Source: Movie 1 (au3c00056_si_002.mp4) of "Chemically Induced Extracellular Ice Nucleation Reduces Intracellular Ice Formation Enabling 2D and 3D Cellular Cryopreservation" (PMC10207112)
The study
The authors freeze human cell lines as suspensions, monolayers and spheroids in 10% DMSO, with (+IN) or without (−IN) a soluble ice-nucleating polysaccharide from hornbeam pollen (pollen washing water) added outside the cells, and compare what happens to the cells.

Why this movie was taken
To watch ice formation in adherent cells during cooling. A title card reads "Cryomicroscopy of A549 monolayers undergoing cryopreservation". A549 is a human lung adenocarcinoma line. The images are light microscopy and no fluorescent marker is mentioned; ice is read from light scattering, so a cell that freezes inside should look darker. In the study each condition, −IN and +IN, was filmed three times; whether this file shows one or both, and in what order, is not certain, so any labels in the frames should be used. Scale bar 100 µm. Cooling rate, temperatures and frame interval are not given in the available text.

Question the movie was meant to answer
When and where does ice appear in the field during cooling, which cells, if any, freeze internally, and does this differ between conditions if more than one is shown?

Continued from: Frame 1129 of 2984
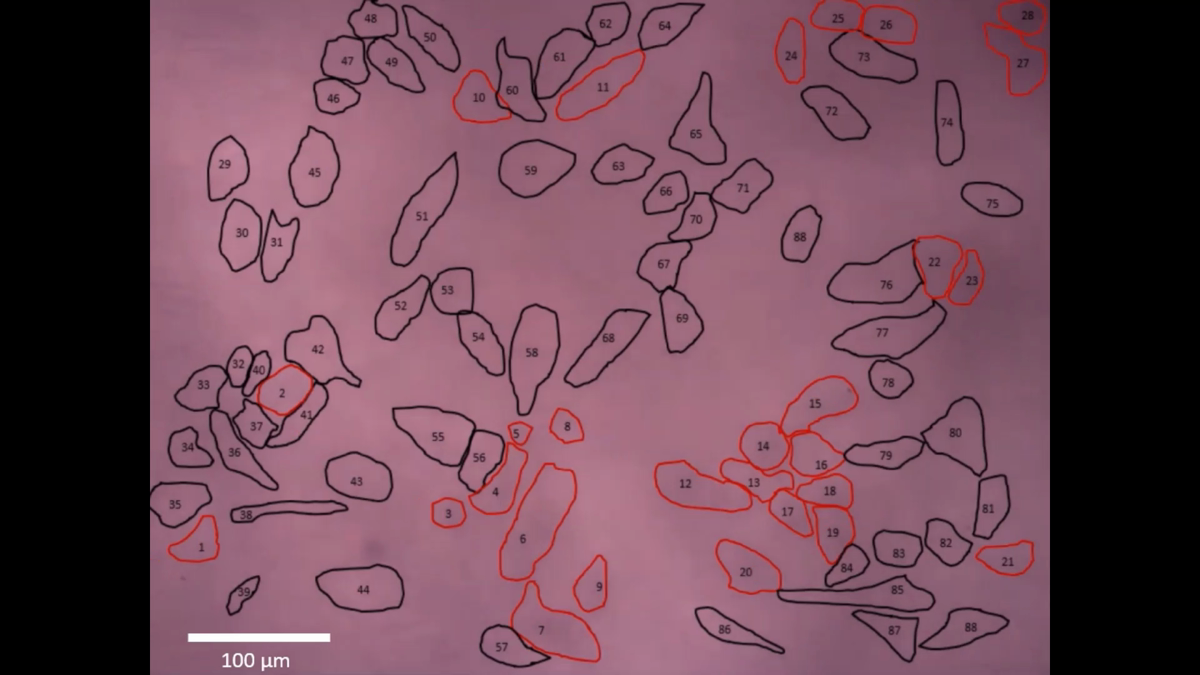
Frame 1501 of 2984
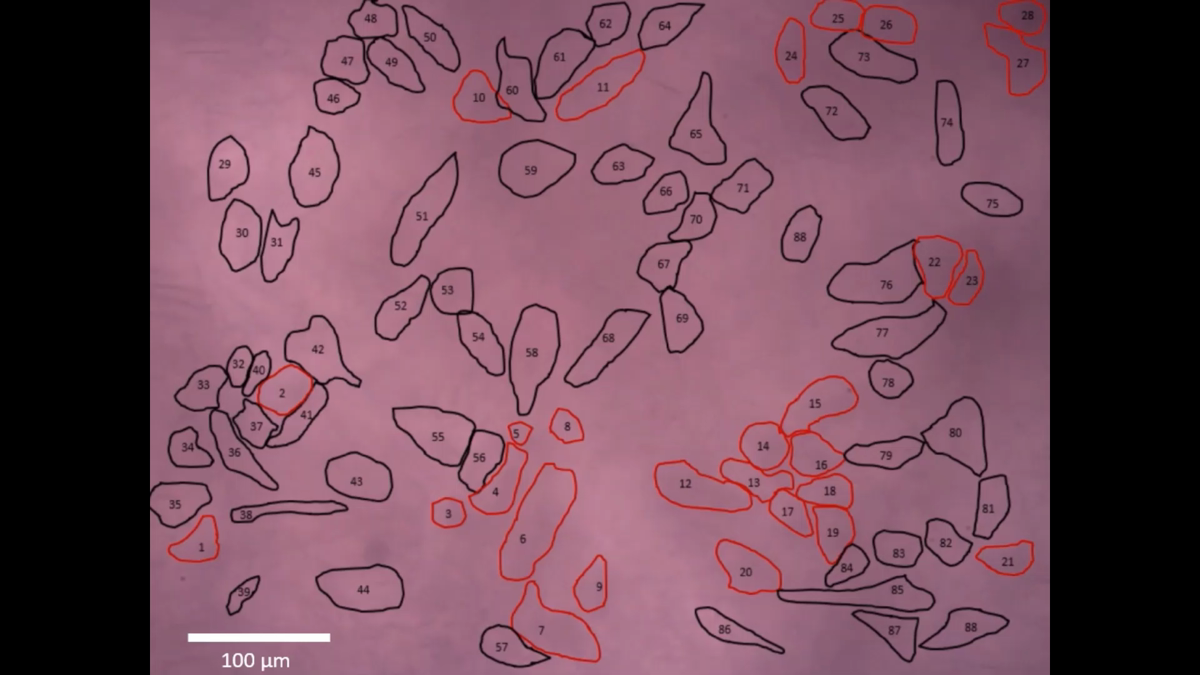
Internal freezing in the A549 cells spreads out in time and then stops. Nine more cells darken during this long stretch: 16, 26 and 1 early on, then 24 and 10, then 22 and 2 with 23 close behind, and last 21. These steps are fainter than the first ones, but each is confined to one cell and persists. After cell 21 no further cell-shaped darkening appears.

Three of them fit ice passing to a touching neighbour: 16 follows its neighbours 14, 15 and 18, 26 follows 25, and 23 follows 22. Cells 1, 24, 10, 2 and 21 touch no cell seen to freeze, so local starts remain just as necessary. Cells 76, 79 and 73, which touch frozen cells, do not darken, so contact does not guarantee spread.

Across the whole sequence, 24 of the 28 cells in the first class have now darkened, plus one untraced round cell, and no cell of the second class has. I could not detect a step in 8, 11, 13 or 27; they may have frozen too faintly, or during the field-wide darkening. The thinning of events suggests that the remaining cells have lost enough water, or become viscous enough, to resist freezing, but neither property is visible.

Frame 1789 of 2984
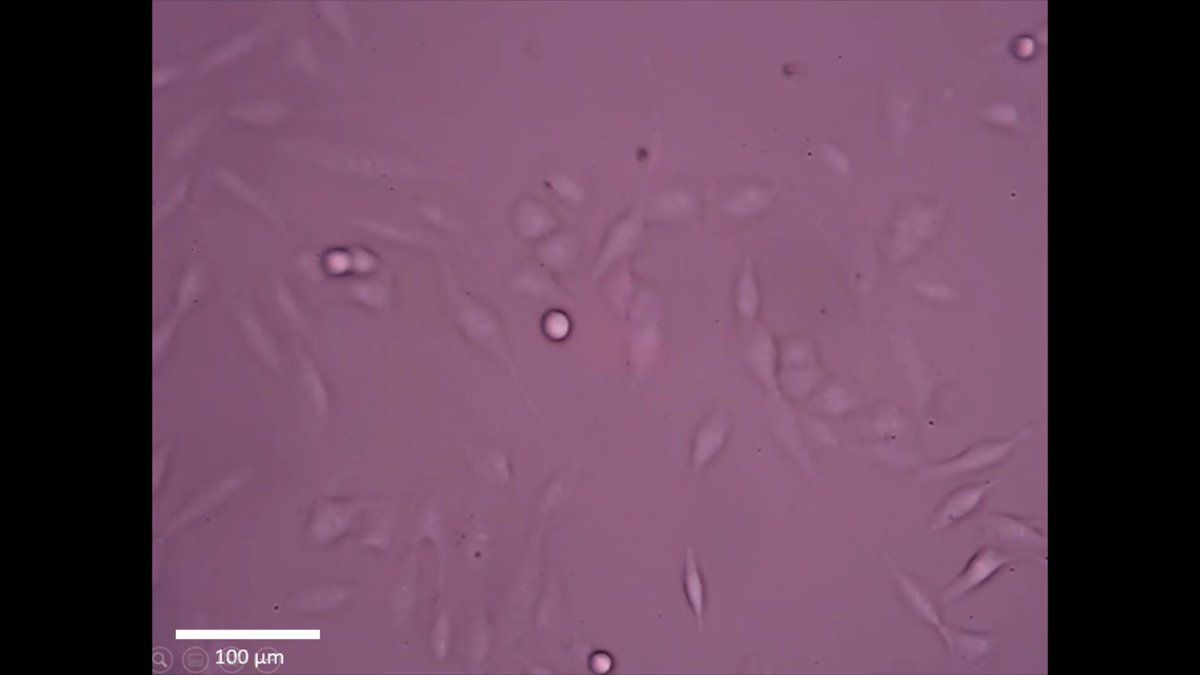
A different group of A549 cells now starts in liquid medium. Their arrangement does not match the traced cells, so this is not the first group thawed. Spread, spindle-shaped and polygonal cells lie in clear fluid with no darkened cytoplasm, and the few round cells with sharp rims resemble the loosely attached ones seen before. This is probably the +IN sequence, but no label here confirms it.

The movie's text reports that 28 of 88 cells (32%) froze internally without the nucleator, and none or very few with it. That count confirms classes 1–28 and 29–88 as frozen and not frozen, and it agrees with the cell-by-cell darkening, in which 24 of the first class and none of the second could be followed. It also means that the untraced round cell that froze first was left out of the count.

If the pollen polysaccharide nucleates outside ice at milder supercooling, as hornbeam pollen extract does in well plates, raising nucleation from about −13 to −7 °C (PMC9296471), these cells should have longer to lose water before their cytoplasm can freeze. This field should test whether single cells still darken after the medium freezes.

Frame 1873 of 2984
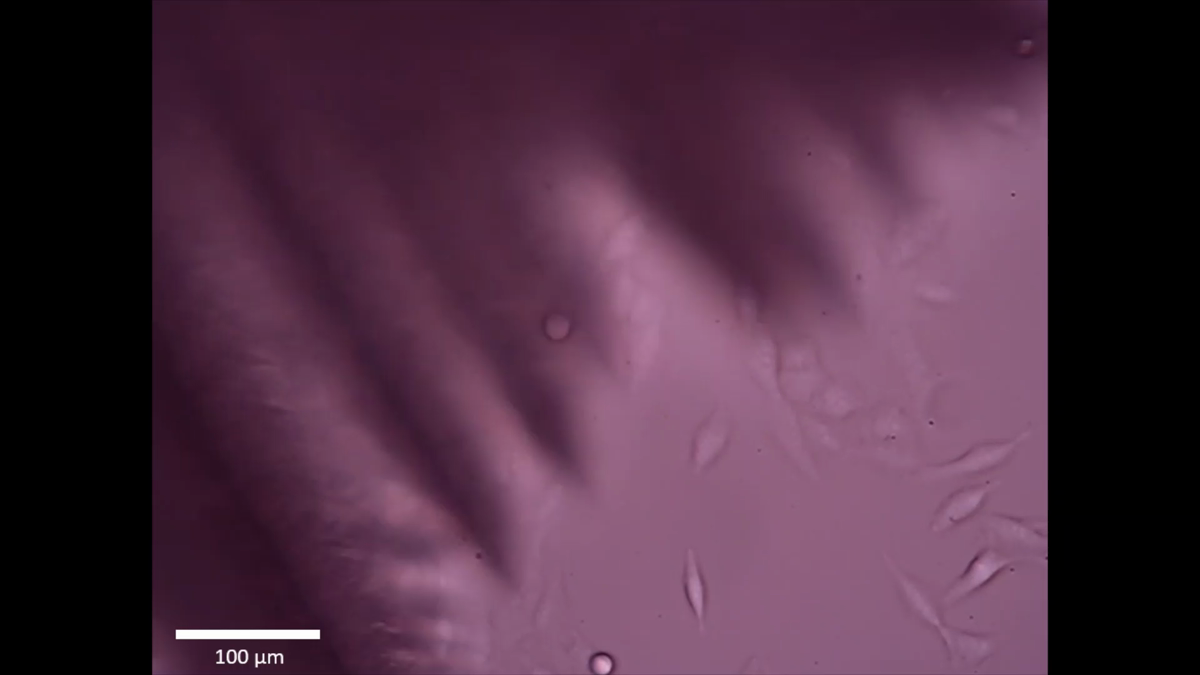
Ice now enters the medium around this second group of A549 cells and is caught part-way across. After a long quiet stretch with no change in the cells, broad dark fingers reach in from the upper left, so the nucleation site probably lies beyond that edge. Cells ahead of the fingers, including the touching chain and the spindle-shaped cells, keep their shapes and clear cytoplasm.

Fingering is expected when growing ice rejects DMSO and salts and must shed heat. Cells caught between fingers should soon sit in concentrated liquid that draws out their water, though no shrinkage is evident yet. The round cell beside one finger has lost its sharp dark rim; more concentrated medium or ice-scattered light could do this. The shading crosses cell borders, so it shows outside ice, not frozen cytoplasm.

The front's speed cannot be compared with the first group's. The field was clear in the views just before, and the fingers are caught in essentially one position, so this ice too crosses within about one camera image. Catching it half-way may be chance timing. Whether it nucleated at milder supercooling, as the pollen nucleator should produce, would need a temperature.

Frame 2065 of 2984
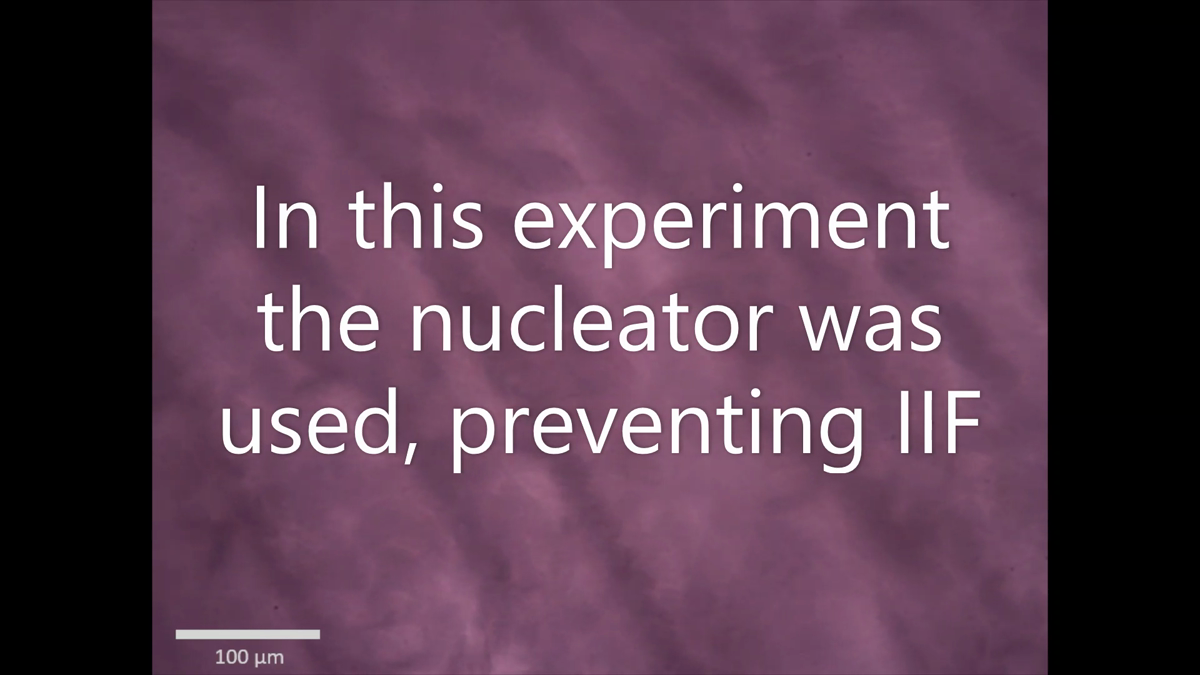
Ice now surrounds the whole second group of A549 cells, and the movie confirms that this is +IN, settling the condition I could only guess at. The fingers finish crossing at once. The deep shade then lifts over a short recovery much like the −IN one, so camera exposure probably explains much of it, leaving slanted bands along the fingers' direction of growth. The bands probably preserve the grain of the ice, with DMSO- and salt-rich liquid between crystals. They sharpen at first and then become patchier, so the ice is still rearranging.

Cells within this ice should be losing water, which makes their cytoplasm harder to freeze. If the pollen polysaccharide started outside ice at milder supercooling, this drying began sooner than in −IN.

The caption says the nucleator prevented intracellular ice formation (IIF). I see no sudden, cell-shaped darkening like those in the −IN cells. This stretch is a poor test, however: the shifting bands vary in brightness as much as a frozen cell would, and the large caption covers and dims much of the field. Neither dehydration nor survival is visible.

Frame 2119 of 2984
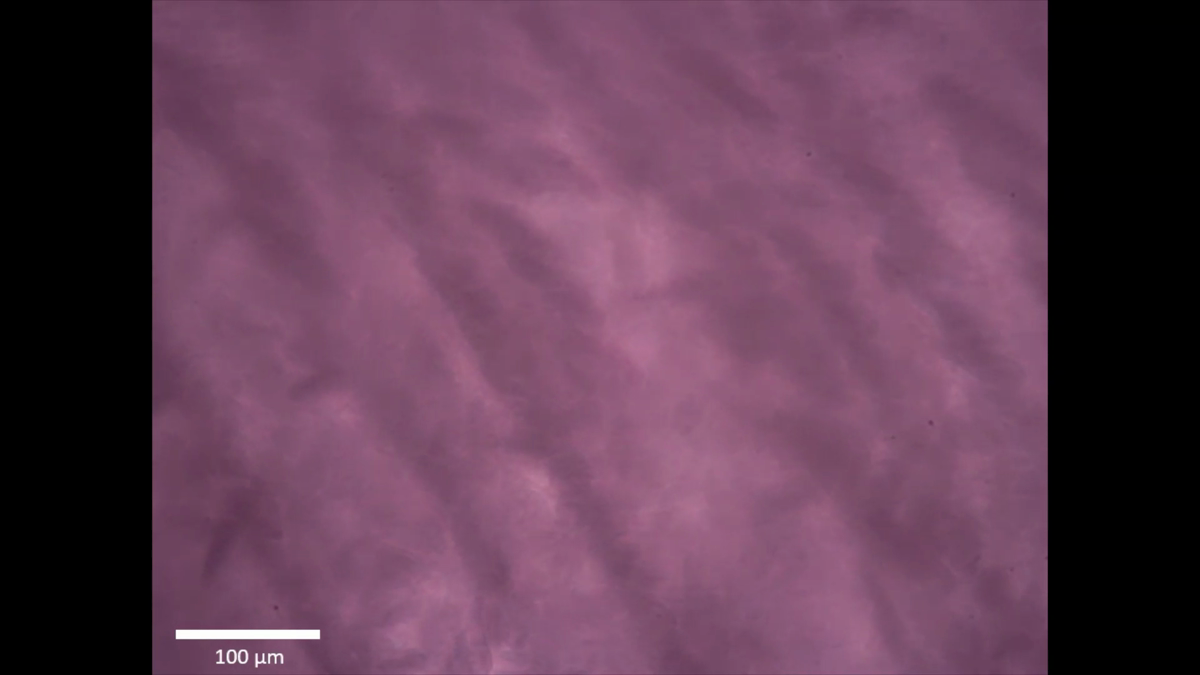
The +IN cells stay locked under ice, and no freezing event stands out in any of them. The field looks brighter mainly because the caption's dimming has lifted, helped by an exposure step. Between such steps the view dims slowly, so the ice is probably still scattering more light as cooling adds to it. The slanted bands keep their direction while their edges shift and their contrast begins to fall.

The main burst of outside freezing therefore looks over, but slower growth and rearrangement probably continue. Added ice would concentrate the DMSO and salts between crystals and draw more water from the cells, lowering the chance of internal ice without any sudden optical signal.

One dark patch of about cell size near the lower edge creeps sideways as it darkens. A frozen cell should darken in place and stay there, so this is more likely a moving ice boundary. With such texture still shifting, and the cell borders hidden, a single faint event could be missed; the quiet is compatible with protection but weak evidence for it. The bands cannot be assigned to ice or liquid, nor matched to individual cells.

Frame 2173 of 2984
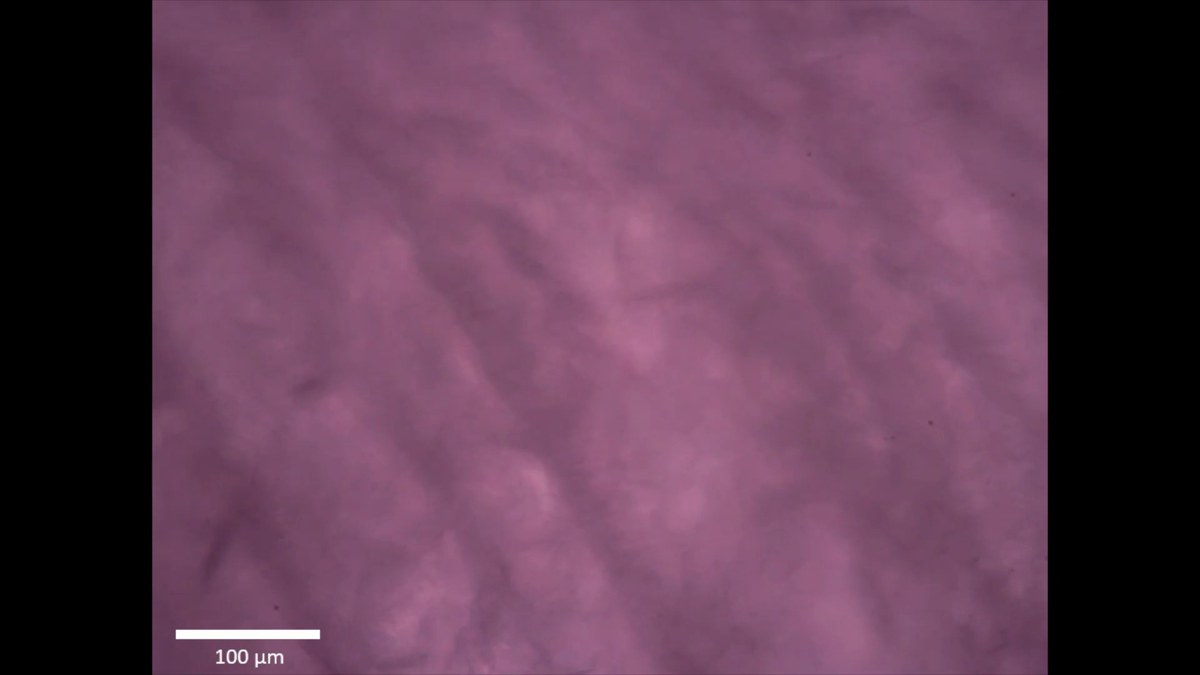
The ice around the +IN cells is slowly remodelling, with still no sign that a cell freezes inside. The slanted bands keep their direction but gradually lose contrast: bright patches near the centre dim and break up, and the dark strips between them blur. No front crosses the field, and no dark patch the size of an A549 cell appears abruptly and stays.

Slow softening fits crystals rounding, thickening or merging as cooling adds ice and the remaining liquid grows richer in DMSO and salts. Slight defocus or frost in the light path could also soften the bands. A rounded outline low in the field becomes clearer, but at roughly 50 µm or more it is too large for a typical round A549 cell, so it is probably ice texture.

The cells are probably still losing water, but their borders remain hidden, so this quiet adds little evidence that the nucleator protected them.

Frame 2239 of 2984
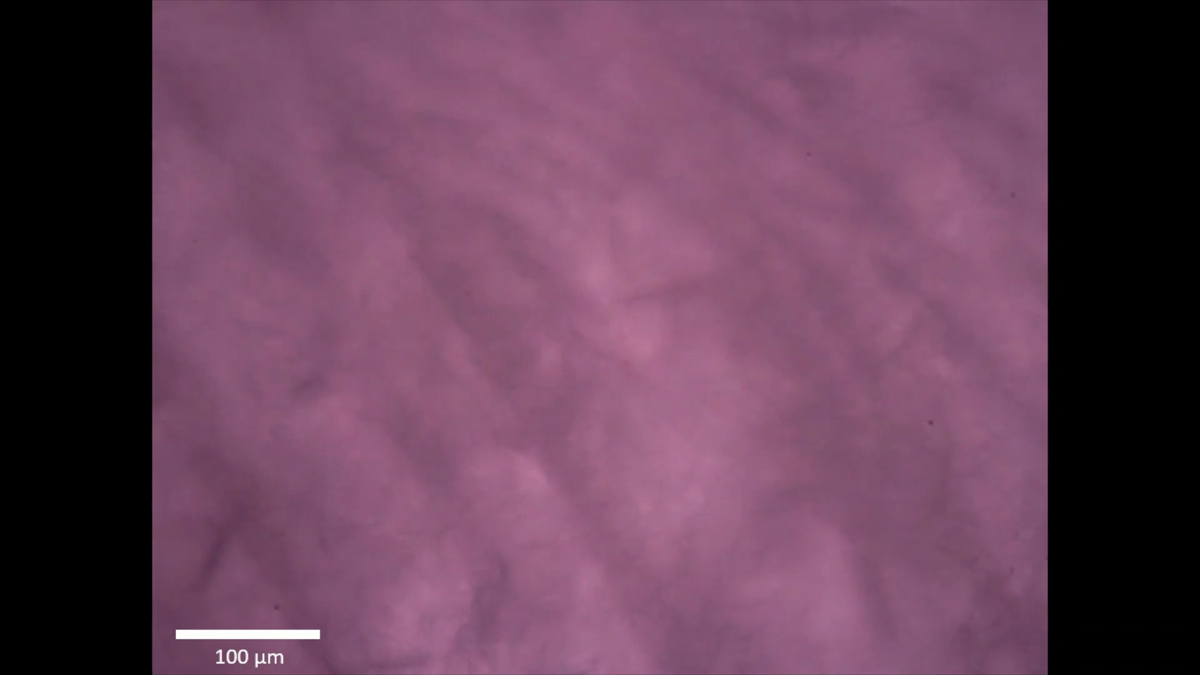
The ice around the +IN cells keeps remodelling slowly, and no A549 cell visibly freezes inside. The slanted bands lose still more contrast while keeping their direction, as expected if crystals are thickening and merging while the solute-rich liquid between them shrinks. The change is gradual and crosses the field without regard to cell size or shape, whereas internal freezing should darken one cell suddenly and leave it dark.

The large rounded outline low in the field loses its curved rim and fades to a small bright patch. That strengthens the earlier reading that it was ice texture, since a cell's border would not be expected to dissolve this way, although haze moving over it could also hide it.

The cells are probably still giving up water to increasingly concentrated medium, but neither their volume nor their membranes can be seen. The quiet remains compatible with protection by the nucleator, without adding much proof.

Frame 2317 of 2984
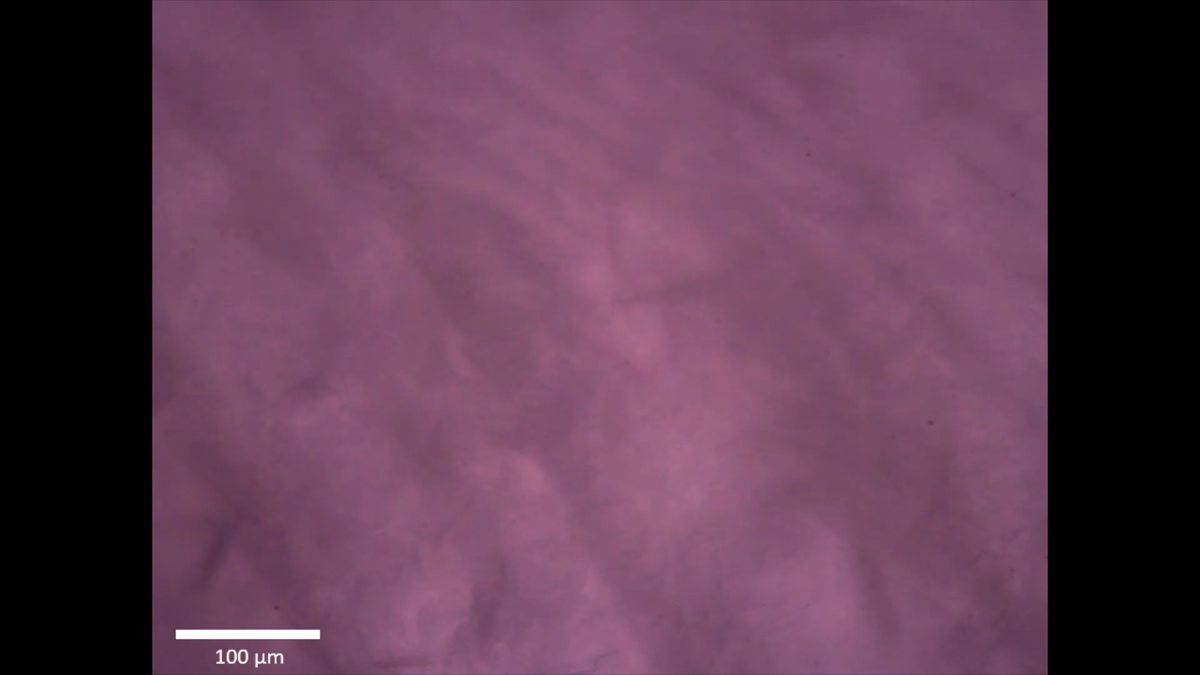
The +IN cells remain under ice that changes only slowly, and no A549 cell visibly freezes inside. The whole field dims slightly and gradually, over bright and dark bands alike, while the bands keep their direction and continue to soften. No patch the size of a cell darkens on its own or abruptly, so the dimming does not look like ice spreading through individual cells or between neighbours.

The dimming does weaken my explanation by crystal merging alone, because fewer, larger crystals should usually scatter less light. Continued cooling may be adding ice and new scattering boundaries as the remaining liquid shrinks, although frost in the light path or drifting exposure would look similar. The cells are probably still losing water to that concentrated liquid, more slowly as their own contents thicken and cold makes the membrane less permeable. Neither volume nor membranes are visible, so protection by the nucleator remains compatible but unproven here.

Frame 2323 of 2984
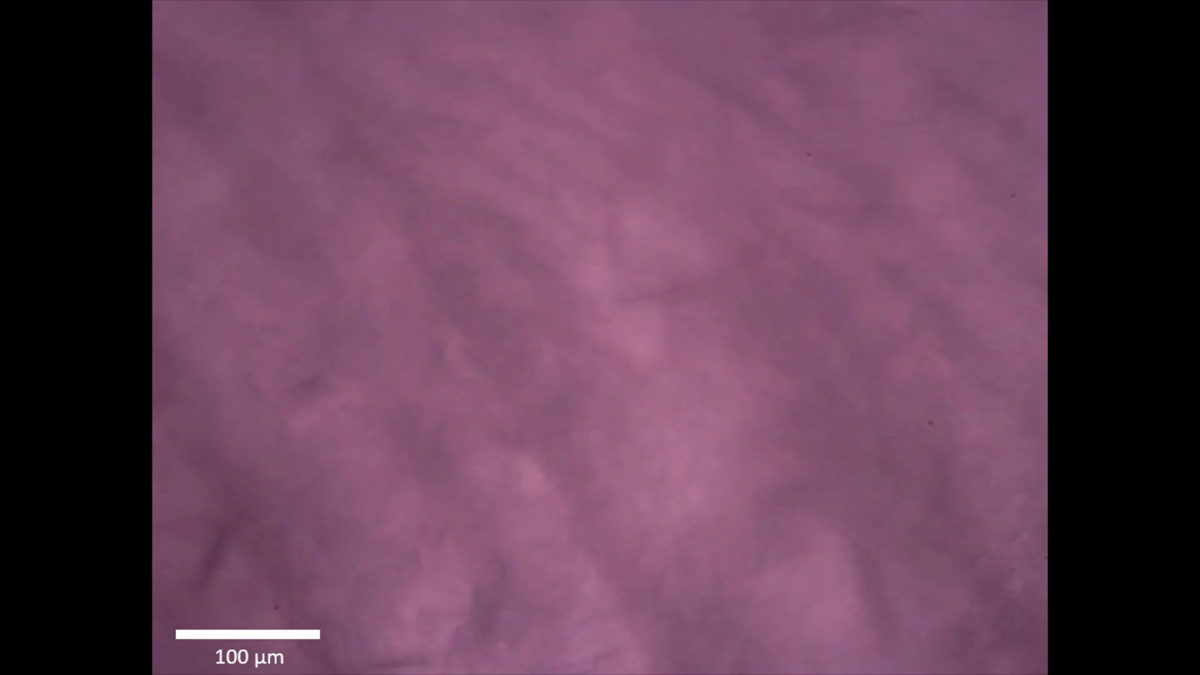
The +IN cells and the ice around them show no real change over this very short interval. The slanted bands, the dark streaks and the bright central patches keep their places and shapes, and no patch the size of an A549 cell darkens, so there is no sign of ice starting inside a cell or passing to a neighbour.

The whole field brightens by about 5% at once, evenly over bands, gaps and any cells beneath. So even and sudden a change is a camera exposure step, not clearing of ice. It matters for the biology because it shows how to read the slow dimming before it: the camera has repeatedly had to compensate for falling light. Together these corrections suggest that light passing through the frozen +IN field has dropped by roughly a fifth since the caption cleared, so the ice, or frost in the light path, was probably still thickening. Any water loss from the cells would be too slow to register over so few frames, and their borders are hidden, so this interval adds almost nothing for or against protection by the nucleator.

